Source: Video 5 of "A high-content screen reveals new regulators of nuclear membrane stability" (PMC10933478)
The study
The authors build a fluorescent reporter intended to reveal nuclear membrane rupture in fixed human cells, and use it with automated image analysis in an siRNA screen for proteins that affect nuclear integrity.

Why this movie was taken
It belongs to the live-cell tests comparing the new reporter with a standard one in the same cells. It shows a U2OS RuptR cell, a human cancer line carrying an shRNA against lamin B1; any siRNA given to this cell is not stated. Left panel: RFP-Cyto, a large luciferase-RFP fusion with no nuclear import or export signal, designed to be cytoplasmic (grey). Middle: GFP-Nuc, GFP with a nuclear localization signal (grey). Right: merge, RFP-Cyto magenta and GFP-Nuc cyan. Single confocal slices, 3 min apart; the clock (hh:mm) runs from 00:00 to 01:00. Scale bar 10 µm. Playback is 1 frame per second.

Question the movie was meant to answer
Does the location or brightness of either reporter change over the hour, when, and do the two reporters agree?

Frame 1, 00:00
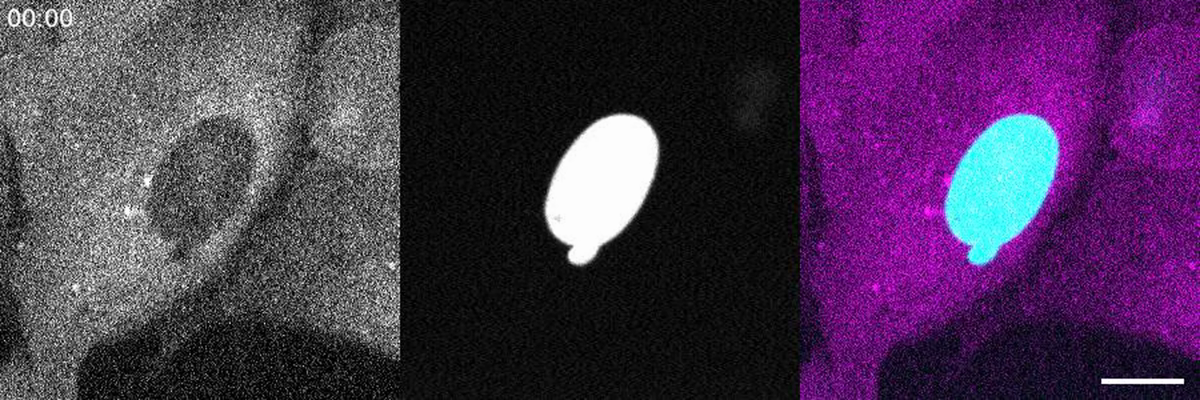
The nucleus of this U2OS cell is intact and compartmentalised, but it already carries a likely weak point: a small bleb at one pole. Nuclear pores normally maintain two separate protein pools. Importins continually carry GFP-Nuc inward through its localization signal, while RFP-Cyto is too large to diffuse through pores and has no signal to be imported. Both patterns hold here, with GFP-Nuc filling the nucleus and barely detectable in the cytoplasm, and RFP-Cyto filling the cytoplasm but depleted from the nucleus.

The bleb contains GFP-Nuc and is joined to the main nucleus by a neck, so it is probably a herniation sharing its nucleoplasm. In other cells, lamin B1 loss opens gaps in the lamina where membrane bulges under pressure and can tear; the lamina is not labelled here.

A tear should let GFP-Nuc out and RFP-Cyto in, and the movie tests whether the two report it together. After repair, import should reclaim GFP-Nuc, whereas RFP-Cyto might stay trapped inside. Nuclear GFP-Nuc looks saturated, so a small leak would show first in the cytoplasm. A neighbour's apparent nucleus has little GFP-Nuc and no clear RFP-Cyto exclusion, possibly from an earlier rupture, though its history is unknown.

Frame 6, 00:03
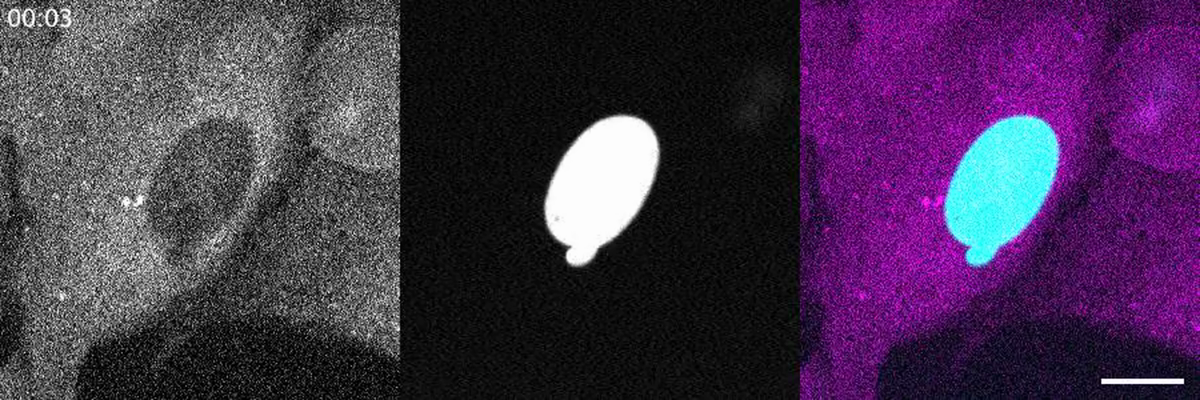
The nuclear barrier is still holding, and neither reporter shows a rupture. GFP-Nuc still fills the nucleus and bleb with no visible rise in the cytoplasm, while RFP-Cyto remains depleted from the nucleus at about half its level in the surrounding cytoplasm, so the two agree. The bleb keeps its neck and roughly its size, which suggests that the herniated membrane can bear its load for now. Brief leaks between frames, or small ones masked by saturated GFP-Nuc, cannot be excluded.

Two RFP-Cyto puncta beside the nucleus have shifted and now lie closer together. They remain in the cytoplasm, so they are not evidence of entry through a tear; they are probably mobile aggregates or lysosomes holding degradation-resistant RFP.

The neighbour keeps its rounded RFP-Cyto outline, an RFP-Cyto focus inside it, and a faint two-lobed GFP-Nuc patch. Mitotic rounding is an alternative to an earlier rupture, but it fits poorly: in a dividing cell of this line, filmed for the same study, GFP-Nuc spreads through the whole cell and RFP-Cyto is excluded from the chromosomes, whereas here GFP-Nuc stays in the patch and RFP-Cyto is not reduced there. Chromatin is unlabelled, so this slice cannot decide.

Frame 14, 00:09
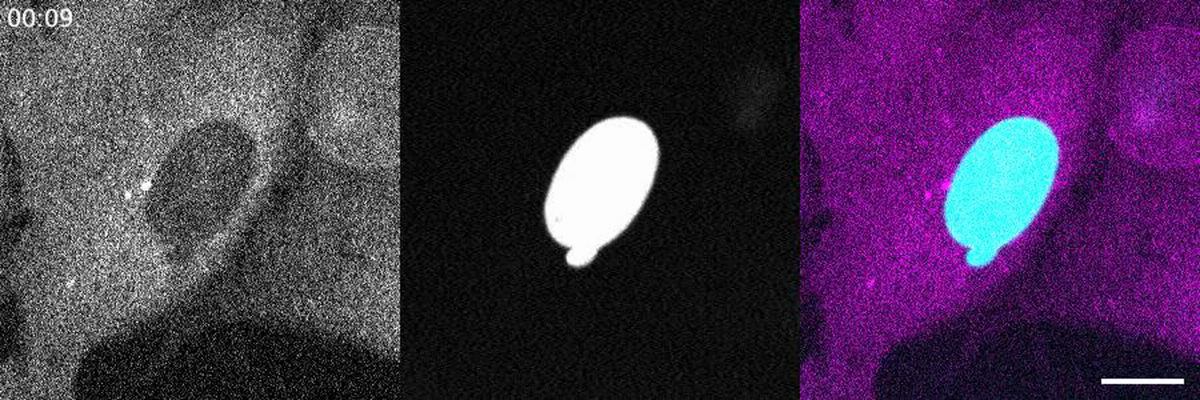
The nuclear barrier goes on holding through 00:06 and 00:09, and the two reporters still agree. GFP-Nuc fills the nucleus and bleb without a visible rise in the cytoplasm, and RFP-Cyto remains excluded. The steady RFP-Cyto exclusion also makes a large, quickly repaired tear between frames less likely: with no export signal, RFP-Cyto that entered should linger after resealing. A small leak could still be hidden in the noise. The bleb changes little, so the herniation is not measurably growing or collapsing.

The RFP-Cyto puncta keep moving beside the nucleus. At 00:06 some signal is stretched along the nuclear edge, and by 00:09 it is a compact, brighter spot there, with another punctum nearby. Vesicles regrouping along microtubules would fit, but so would movement through this thin optical slice. None clearly enters the nucleus.

The neighbour's GFP-Nuc remains faint and confined to its patch, so its state stays unresolved.

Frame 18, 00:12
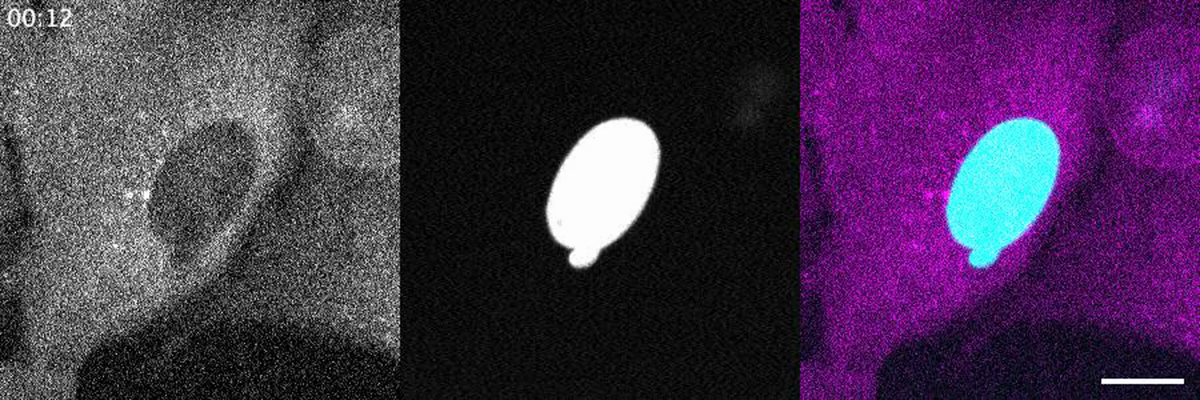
The nuclear barrier holds through 00:12, with no visible GFP-Nuc escape into the cytoplasm and no filling of the nucleus by RFP-Cyto, so the reporters still agree. The bleb keeps its neck and size. RFP-Cyto also looks depleted where the bleb sits, which suggests that the herniated membrane is itself still sealed, although noise limits this reading for so small a compartment.

A tiny GFP-Nuc-poor spot near the nuclear edge persists and travels with the nucleus as it shifts slightly. It is therefore probably a real structure, perhaps a small inclusion or a membrane infolding, rather than a fresh leak; RFP-Cyto shows no matching entry there.

The RFP-Cyto puncta remain outside the nucleus, the one nearest it now dimmer, as expected if it is drifting out of the slice. The neighbour's GFP-Nuc stays faint, and its state is still unresolved.

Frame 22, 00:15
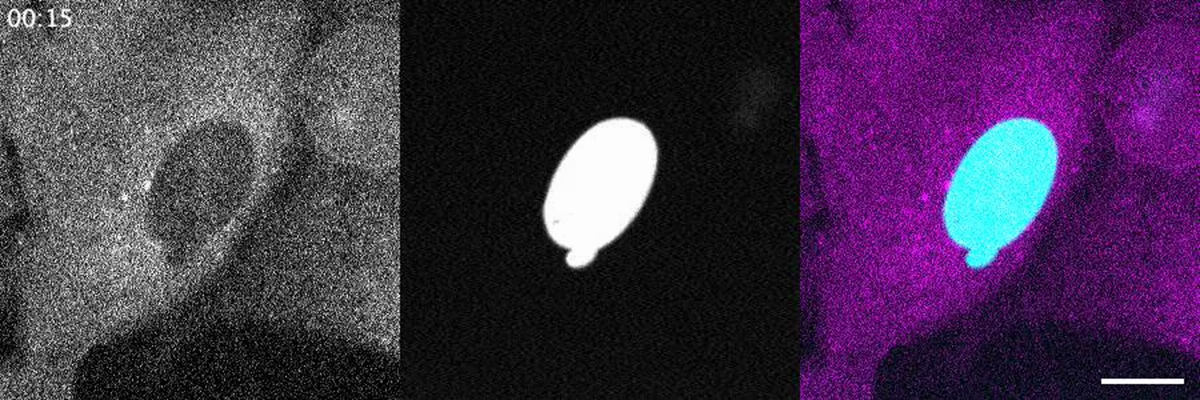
The nuclear barrier is still holding at 00:15. GFP-Nuc fills the nucleus and bleb with no visible rise in the surrounding cytoplasm, and RFP-Cyto stays depleted from the main nucleus, so both reporters still indicate no rupture. The bleb keeps its neck and approximate size as it moves slightly with the nucleus, so the herniation is being carried along rather than strained into visible growth. RFP-Cyto is depleted over the bleb as well, to roughly half its level in the cytoplasm beside it, so the herniated compartment is probably sealed along with the nucleus it opens from.

The GFP-Nuc-poor spot also persists and moves with the nucleus, which favours a stable inclusion or infolding.

The RFP-Cyto punctum nearest the nucleus remains distinct and has shifted along its edge, so my suggestion that it was drifting out of the slice is not supported. It is still outside, probably a vesicle or aggregate moving along the envelope. The neighbour remains unresolved.

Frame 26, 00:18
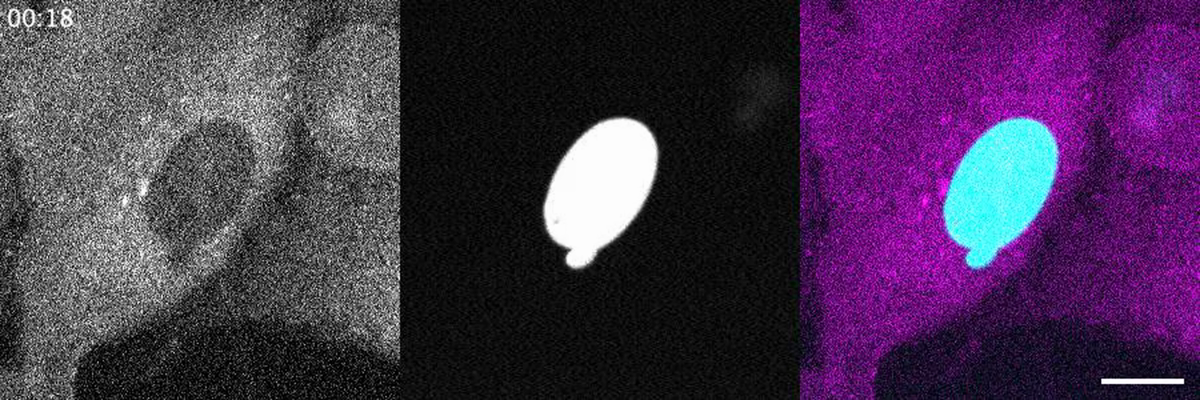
The nuclear barrier is still intact at 00:18, and the two reporters still agree. GFP-Nuc fills the nucleus and bleb without spreading visibly into the cytoplasm, and RFP-Cyto remains excluded from the nucleus. RFP-Cyto depletion also continues into the bleb at about the same depth as before, as expected of a sealed herniation. The bleb and its neck are essentially unchanged, so there is still no sign of the herniation swelling before a tear or collapsing after one.

The RFP-Cyto punctum at the nuclear edge now looks slightly elongated along the envelope, with its neighbour still nearby. Both remain cytoplasmic, probably vesicles or aggregates shifting locally, although two touching puncta or a small focus change could give the same shape.

The neighbour keeps its rounded outline and faint GFP-Nuc patch. It shows no visible recovery of nuclear GFP-Nuc, but 18 minutes is too short to separate an unrepaired rupture from simply low reporter expression or a damaged cell.

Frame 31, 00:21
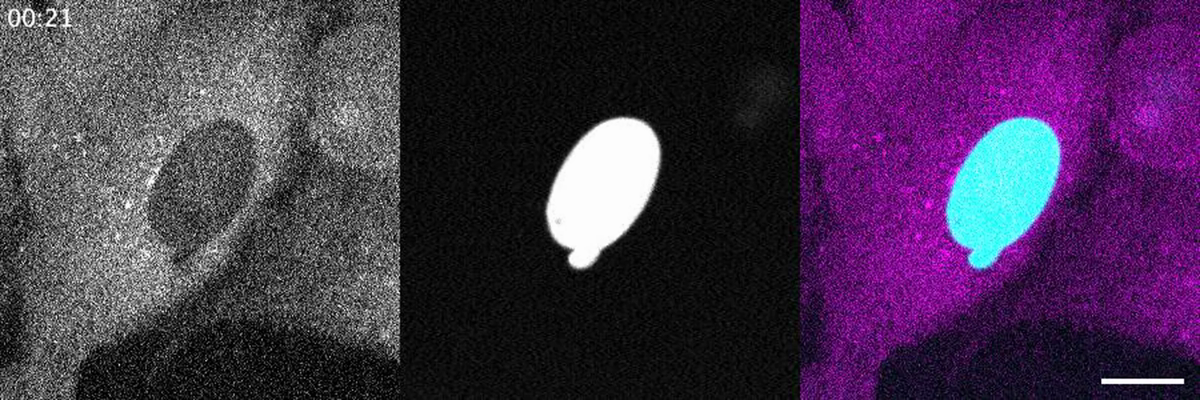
The nuclear barrier still holds at 00:21, and the reporters continue to agree. GFP-Nuc remains confined to the nucleus and bleb, while nuclear RFP-Cyto stays at about half its cytoplasmic level, as it has since the start, and the depleted zone extends into a small pocket at the bleb. This supports a sealed herniation continuous with the nucleoplasm. The bleb shows no clear growth or collapse as it shifts slightly with the nucleus, so any pressure on its membrane has not produced a detectable tear.

The elongated RFP-Cyto signal at the nuclear edge has given way to smaller, dimmer puncta along and near the envelope. They may be vesicles dispersing or leaving this thin slice; their loss at the edge is not matched by RFP-Cyto filling the nucleus, so it is not evidence of entry.

The neighbour keeps the RFP-Cyto focus inside its rounded outline that it has carried since the first frame, with GFP-Nuc still faint. Without a chromatin or envelope marker, this could be an aggregate or an uneven pool, and does not settle its state.

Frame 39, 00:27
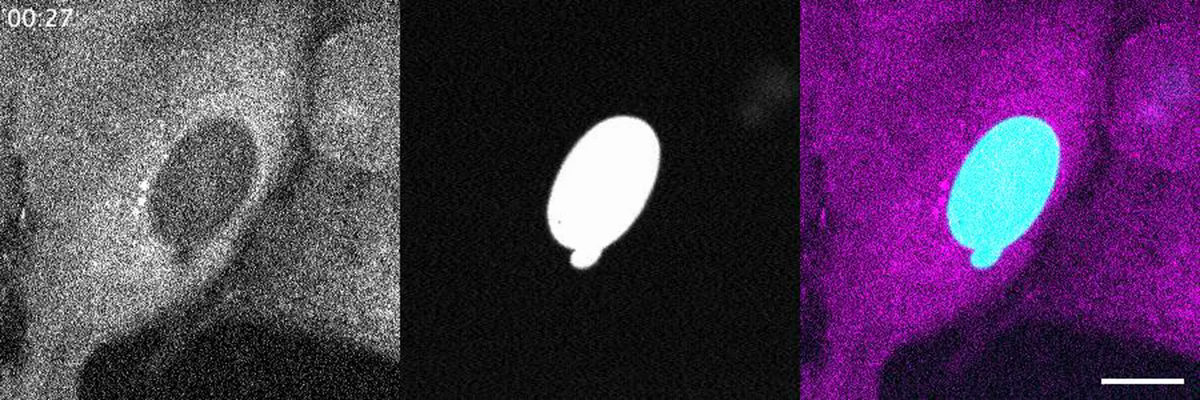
The nuclear barrier holds through 00:24 and 00:27, with GFP-Nuc confined to the nucleus and bleb and RFP-Cyto kept out of the nucleus. RFP-Cyto looks brighter around the nucleus at 00:27, but the nucleus and the neighbouring cells brighten too and the nuclear level stays at half the cytoplasmic one, so this is a frame-wide change in signal rather than a leak or a local build-up. RFP-Cyto is still depleted at the bleb, again to about half of its surroundings, and the bleb keeps its GFP-Nuc and its neck, so the herniation is probably still sealed.

RFP-Cyto puncta gather again at the nuclear edge, as a bright spot with a companion at 00:24 and a short row at 00:27, so dispersal, which I suggested at 00:21, was at most temporary. Local vesicle traffic would fit, though individual puncta cannot be tracked at 3-minute spacing.

The neighbour's internal RFP-Cyto focus persists and its GFP-Nuc has not recovered, leaving its state unresolved.

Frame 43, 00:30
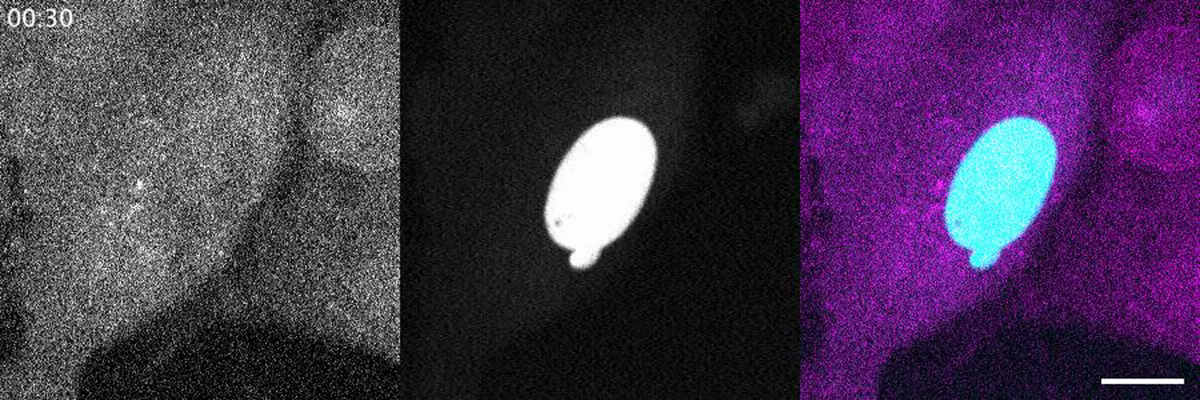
The nuclear membrane has ruptured between 00:27 and 00:30, and both reporters show it in the same interval. RFP-Cyto has flooded the nucleus, rising from about half to nearly 90% of the level in the surrounding cytoplasm and erasing most of its dark outline, while GFP-Nuc now appears as a faint haze through the cytoplasm, bounded by the cell's edge. A focus shift is unlikely, because the nucleus stays sharply outlined in GFP-Nuc.

A protein as large as RFP-Cyto must have entered through a hole far wider than a pore, probably by diffusion. GFP-Nuc remains far more concentrated in the nucleus, so its escape is incomplete; a small hole, continuing import, nuclear binding or early resealing could explain this, and saturation hides how much was lost. The GFP-Nuc-poor spot is several times larger than before, probably because partial loss lowers saturation around it.

RFP-Cyto rises in the bleb too, so the herniation shared the flood. GFP-Nuc dips in the bleb and along the nuclear margin, but the bleb keeps its size and does not collapse. Nothing therefore singles it out as the tear, although it remains a likely site; the hole itself is not visible. The next test is whether GFP-Nuc is cleared from the cytoplasm while RFP-Cyto stays trapped.

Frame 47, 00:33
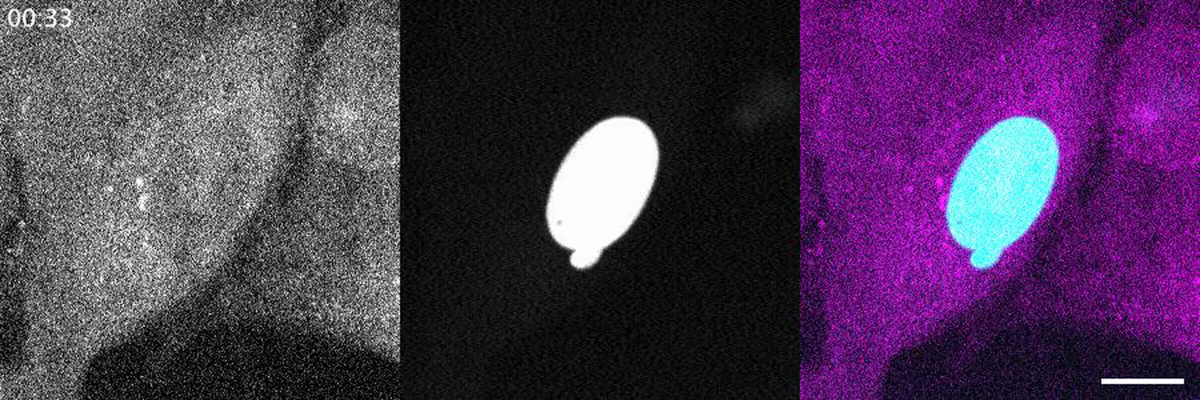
The nucleus is already recovering its GFP-Nuc, and the two reporters now part ways. The cytoplasmic GFP-Nuc haze has fallen to roughly 40% of its 00:30 level by 00:33, while the nucleus and bleb stay filled, as expected if importins are carrying the escaped protein back faster than it leaks. This implies that the hole has closed or become very small, probably within a few minutes of opening. In other cells, BAF recruits repair machinery including ESCRT-III to such tears [PMC8909658], but neither is labelled here.

RFP-Cyto still fills the nucleus to nearly the cytoplasmic level. With no export signal and too large for the pores, it is probably trapped behind the repaired membrane, so it records a rupture that GFP-Nuc is ceasing to show.

The GFP-Nuc-poor spot has shrunk again, so its enlargement at 00:30 probably reflected temporary GFP-Nuc loss. GFP-Nuc is also bright again in the bleb, which keeps its neck, so repair has not removed the herniation. RFP-Cyto puncta remain grouped beside the nucleus.

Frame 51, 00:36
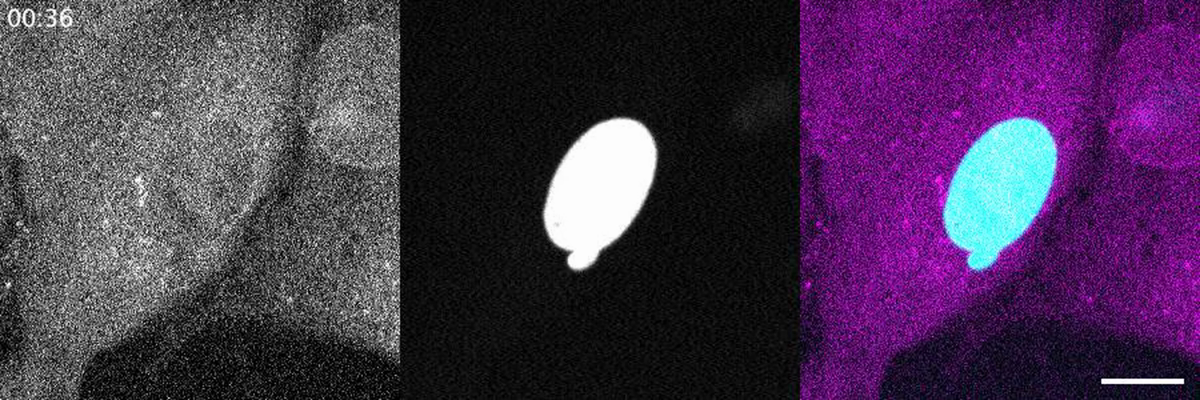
The nuclear barrier appears to be resealed at 00:36, and import has restored much of GFP-Nuc's original distribution. Roughly a sixth of the 00:30 cytoplasmic haze remains, so the escaped pool has more than halved again in three minutes, while the nucleus and bleb stay filled and the GFP-Nuc-poor spot is small. Judged by eye from GFP-Nuc alone, this cell would now look almost as if it had never ruptured.

RFP-Cyto still marks the event, because the nucleus remains at nearly 90% of cytoplasmic brightness rather than returning to its earlier dark state. Its outline is faintly visible, with darker patches inside. Dense chromatin or nucleoli taking up space would explain these, since the overall nuclear level is essentially the same as at 00:30; there is no sign yet of RFP-Cyto being removed.

The bleb and its neck persist, so the herniation outlasts the repair. The neighbour keeps its rounded RFP-Cyto body and faint GFP-Nuc, leaving its state unresolved.

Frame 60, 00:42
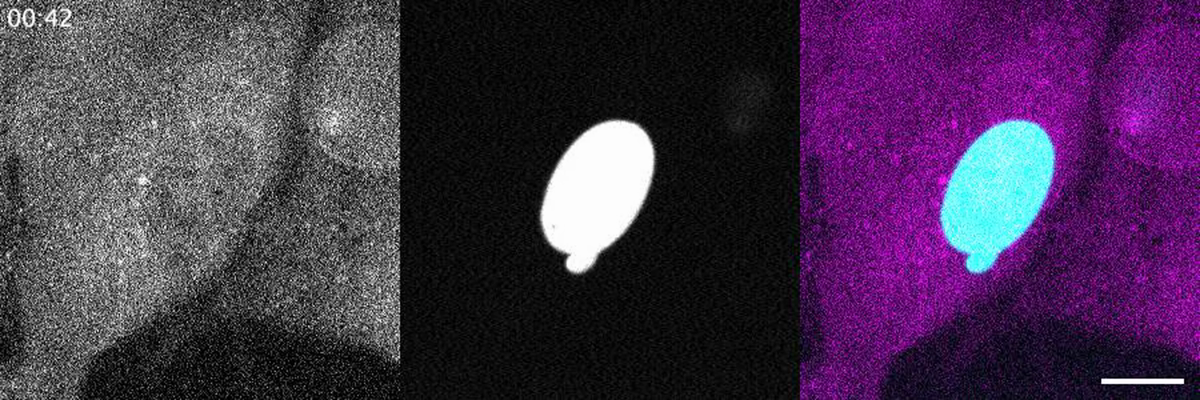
The repaired nucleus holds a mixed state through 00:39 and 00:42. GFP-Nuc stays concentrated in the nucleus and bleb, and the last trace of cytoplasmic haze, about 6% of its peak, is still shrinking, so import is finishing the job and there is no sign of a second rupture. RFP-Cyto remains inside at about 80-90% of its level in the surrounding cytoplasm about 12 minutes after the tear was first seen, while the haze has all but gone. This strengthens the case for trapping, because a sealed envelope with working import would restore GFP-Nuc but offer RFP-Cyto no exit. Darker patches within the nuclear RFP-Cyto keep their positions from frame to frame, as nucleoli or dense chromatin would, and do not amount to clearance.

The GFP-Nuc-poor spot enlarges slightly at 00:39 and shrinks by 00:42 without detectable GFP-Nuc escape. These small changes lie within its range before the rupture, unlike the jump at 00:30, so they say nothing about leakage; small shifts in depth could cause them.

The bleb persists unchanged. The neighbour's GFP-Nuc remains faint, so its state is still unresolved.

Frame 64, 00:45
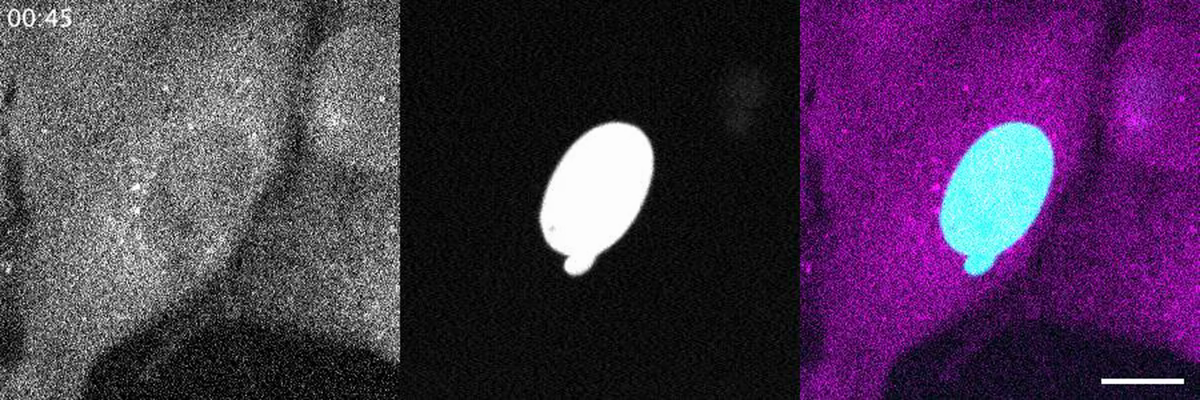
The repaired nucleus keeps its mixed state at 00:45, about 15 minutes after the tear was first seen. GFP-Nuc stays concentrated in the nucleus and bleb with no new cytoplasmic haze, so import is working behind a barrier that shows no sign of reopening. RFP-Cyto still fills much of the nucleus. It looks brighter in the cytoplasm than at 00:42, but it brightens equally in the nucleus and in the neighbouring cells, so this is a frame-wide change in signal and the nuclear share of RFP-Cyto is the same. The trapped pool is neither leaving nor growing measurably over these three minutes, and its contrast with the cytoplasm remains far weaker than before the rupture.

The bleb and its neck are unchanged, leaving the probable weak point in place. Several RFP-Cyto puncta now sit along the nuclear edge where one dominated at 00:42, probably local vesicle traffic. The neighbour's faint GFP-Nuc has not recovered, so its state remains unresolved.

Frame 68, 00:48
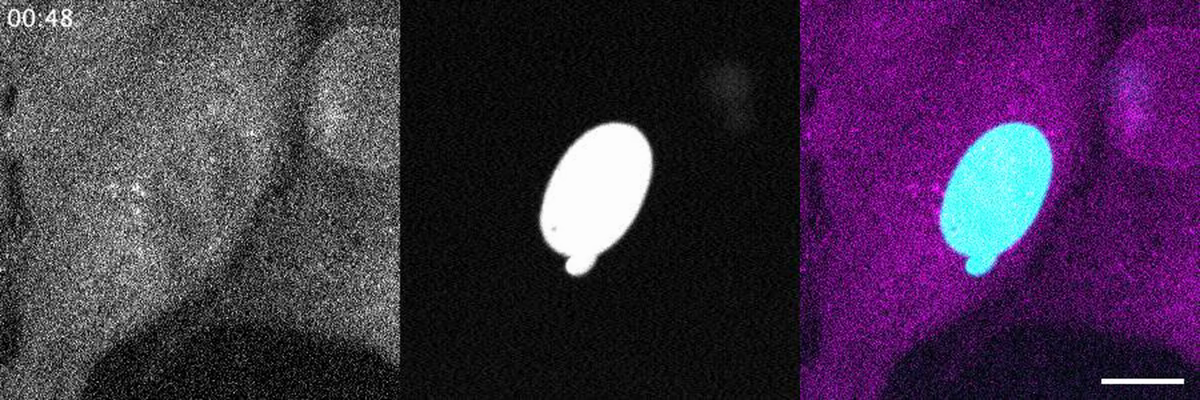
The repaired nucleus stays in its mixed state at 00:48, about 18 minutes after the tear was first seen. RFP-Cyto still occupies the nucleus at 80-85% of the level in the surrounding cytoplasm. The whole frame is dimmer in RFP-Cyto than at 00:45, so the nuclear outline is harder to see, but the nuclear share has not risen; if anything it is a few percent lower than just after the tear. That fits protein mostly trapped behind a closed envelope, with slow loss neither shown nor excluded. GFP-Nuc remains concentrated in the nucleus and bleb, and the cytoplasm is back at about its pre-rupture level, so import and the barrier are working, and the necked bleb has not visibly changed.

The RFP-Cyto puncta form a loose cluster beside the nucleus, probably local vesicle movement.

The neighbour's faint GFP-Nuc patch has shifted within the rounded RFP-Cyto body and brightened somewhat, but still occupies only a small part of it. The GFP-Nuc has not spread through the body and RFP-Cyto is not excluded from the patch, which argues against mitosis; a ruptured nucleus, a damaged cell or a low expresser remain possible.

